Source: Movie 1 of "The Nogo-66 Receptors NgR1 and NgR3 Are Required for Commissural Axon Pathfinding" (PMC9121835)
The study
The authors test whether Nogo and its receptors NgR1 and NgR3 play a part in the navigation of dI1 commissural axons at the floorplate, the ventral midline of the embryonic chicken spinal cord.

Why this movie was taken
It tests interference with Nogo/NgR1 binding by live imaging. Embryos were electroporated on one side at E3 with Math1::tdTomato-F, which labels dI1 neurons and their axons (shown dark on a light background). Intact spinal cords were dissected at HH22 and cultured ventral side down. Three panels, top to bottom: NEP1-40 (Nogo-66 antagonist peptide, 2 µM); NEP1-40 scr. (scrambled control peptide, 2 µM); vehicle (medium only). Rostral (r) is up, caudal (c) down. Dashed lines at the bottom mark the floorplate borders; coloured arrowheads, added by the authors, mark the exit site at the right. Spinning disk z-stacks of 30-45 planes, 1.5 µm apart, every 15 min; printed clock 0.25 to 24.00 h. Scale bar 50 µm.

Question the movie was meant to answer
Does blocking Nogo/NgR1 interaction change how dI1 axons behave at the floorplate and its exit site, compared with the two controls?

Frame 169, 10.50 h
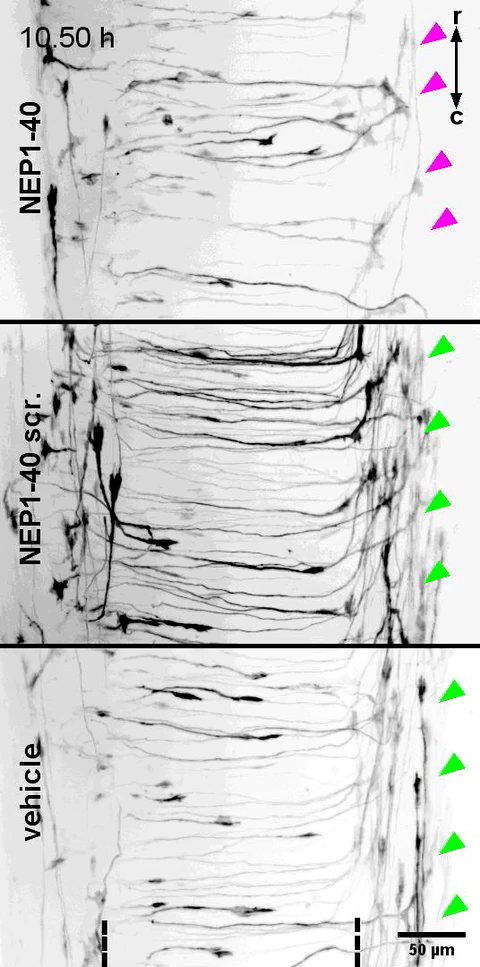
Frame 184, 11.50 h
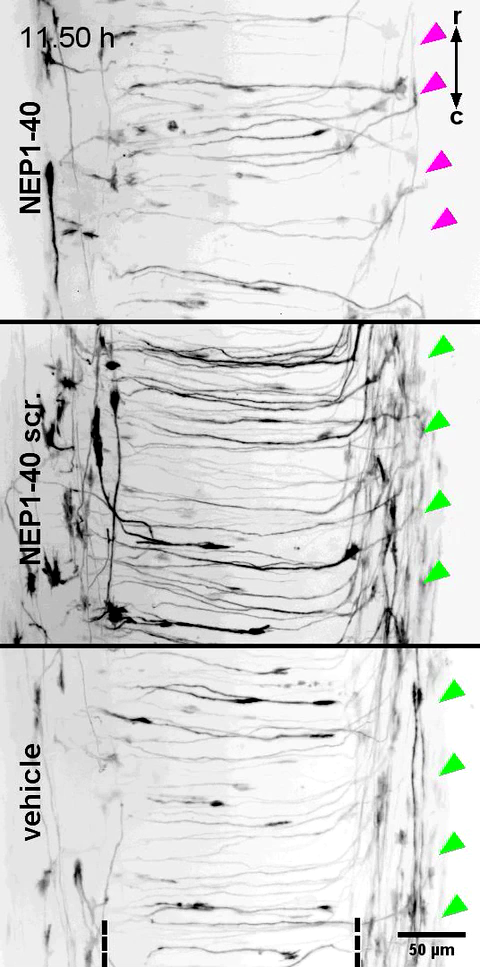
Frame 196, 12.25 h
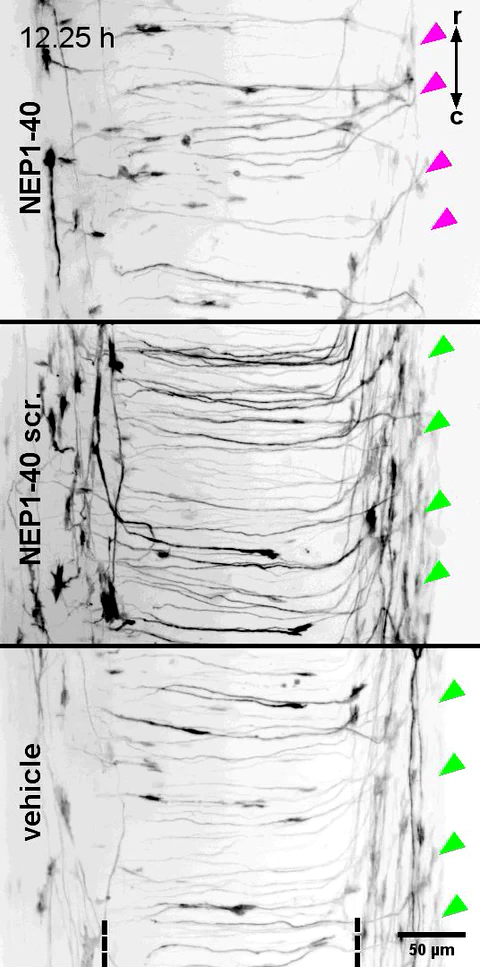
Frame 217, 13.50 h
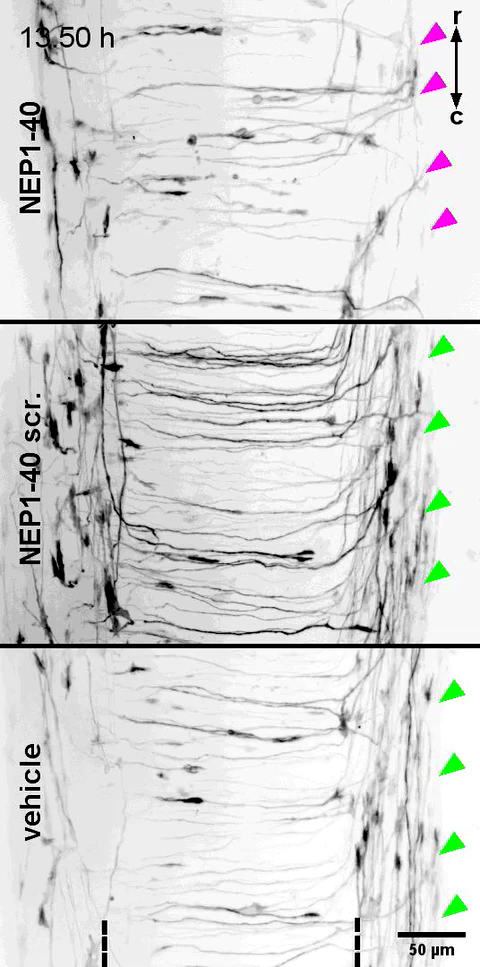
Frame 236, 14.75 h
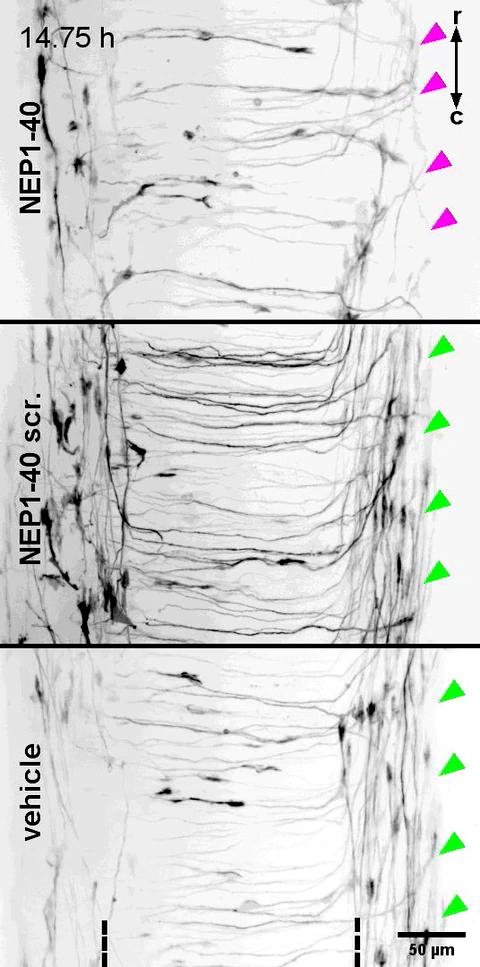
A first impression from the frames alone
One caudal choice may be copied by followers through axon contact. Seen: one growth cone turns caudally at about 10.25-11.75 h. Another lingers broad over its shaft for about 3 h, then arcs along nearly the same course by 15.25-16.25 h. Around 20 h a further follower tracks a predecessor's arc. Inference: adhesion to the earlier axon may outweigh weakened rostral cues, so a few primary errors could be amplified. A shared local cue defect would look similar.

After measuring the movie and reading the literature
Some later axons follow ones that turned wrong
In a chick spinal cord where Nogo signalling is blocked, some but not all later nerve fibres grow along an earlier fibre that went the wrong way, a behaviour the authors already list among their errors and the same laboratory had described before with a different receptor.

Contact, the core of the proposed mechanism, could not be tested: the movie is a projection, no leader was removed, and every axon was exposed to the peptide. A check in Movie 2 and a small count both came out mixed.

Commissural axons normally cross the floorplate and turn rostrally. The first reader noticed that with NEP1-40 one axon veers caudally and later ones seem to copy it, and proposed that contact spreads the error.

The observation holds. After removing repeated frames (96 real time points), the leader crosses a rostrally angled axon at about 10.5 h and leaves a thin caudal arc by 11.5 h. A second growth cone reaches the fork, advances only about 12 µm between 12.0 and 13.25 h, then runs down the arc to the exit line by 15.25 h. The older fibre projects ahead of its tip, and two strands are later partly resolved. Its shaft lies about 4.5 µm from the leader's earlier trace. It then stalls for about four hours, so it never completes a caudal turn. A later pair at 18.5-19.75 h shares its course within about 1.5 µm.

Copying is not the rule. Of 5 clear later cones that came to a caudal arc, 2 ran on the older shaft, 1 ran parallel and converged, and 2 did not copy: one most likely left rostrally and one went straight on. In Movie 2 one cone takes the course of an earlier caudal axon, but the traces are about 6.7 µm apart. Read hourly, the control panels show no caudal arc with followers, though one vehicle axon dips caudally and bends back.

Fasciculation is the best reading for the two on-shaft cases, because rostral growth remained possible at the same spot. A shared cue defect must produce the leaders and could produce followers too: caudal arcs arose at other levels, and one leader left an earlier caudal neighbour to turn separately. Amplification is inference.

None of this is new in kind. The source paper lists fasciculation with a caudally turned axon among its aberrant phenotypes and marks it in Figure 2C and Movie 2. The same laboratory had described 'collective behavior' of followers after Fzd3 knockdown, with the same caveat. What remains is modest: the 48% aberrant score pools leaders and followers, so axons in one cord may not be independent errors. Figure 2D plots three points per group, apparently one per embryo, which limits the harm. Mosaic block and leader ablation would decide the matter.

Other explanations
1. Shared cue or receptor defect: every axon is in NEP1-40 and each errs independently along similar geometry. For: other caudal arcs at other levels (y 190-240 from 17 h; (396,107) to about (420,150) at 23-23.75 h); the late leader left an earlier caudal neighbour at x about 335 and turned on a separate course; the 22-24 h cone and the Movie 2 pair run parallel rather than together. Against: close coincidence of the late pair and the tip riding on the fibre for follower 1. About 0.33 as sole cause; very likely a contributor, since leaders need it.
2. Chance crossing in projection at different depths: about 0.10. Against: long co-alignment. Cannot be excluded without z.
3. Imaging artefact (repeated frames, drift, bleaching): about 0.02. Repeats removed, field shift small.
4. The same axon regrowing rather than a second one: unlikely for follower 1, whose proximal shaft enters the fork on a separate course while the leader's shaft is still visible.

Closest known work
Nearest opened: PMC8248161 (Dumoulin and colleagues 2021, same laboratory and culture). After Fzd3 knockdown in dI1 axons: 'Often, collective behavior was seen, that is, after a first axon turning caudally many other growth cones seemed to follow the same path and fasciculated with axons that turned in the wrong direction'. Its text says contact may explain this but a purely cell-autonomous effect cannot be ruled out. Same idea, same caveat; differs in the perturbation (Fzd3 knockdown in neurons, not bath NEP1-40). Normal cords there: 98% rostral, 2% caudal.
PMC9121835 (source, opened): same phenotype, named and marked; no claim about amplification.
Left as new: only the timing of single cases and the note that some cones do not copy.
PMC3639936 (chicken dI1 axons of the two sides cross independently) and PMC7946425 (Endoglycan and growth cone adhesion): seen only as search results, not opened; neither abstract concerns copied errors.

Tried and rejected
The first ridge trace failed on an indexing error and was replaced by a column-wise minimum-cost trace. The leader's trace contrast (11-17 grey levels) was only slightly above the same corridor before the leader existed (7-13), so its identity rests on the image sequence. A trace of the Movie 2 pair, run as a check, came out against tight coincidence (6.7 µm). No full leader/follower census: faint cones could not be followed reliably, so the 2/1/2 count is by eye and may be biased to bright cones. No depth information. Searches for retinotectal leader-follower misrouting returned nothing relevant, so it is not cited.

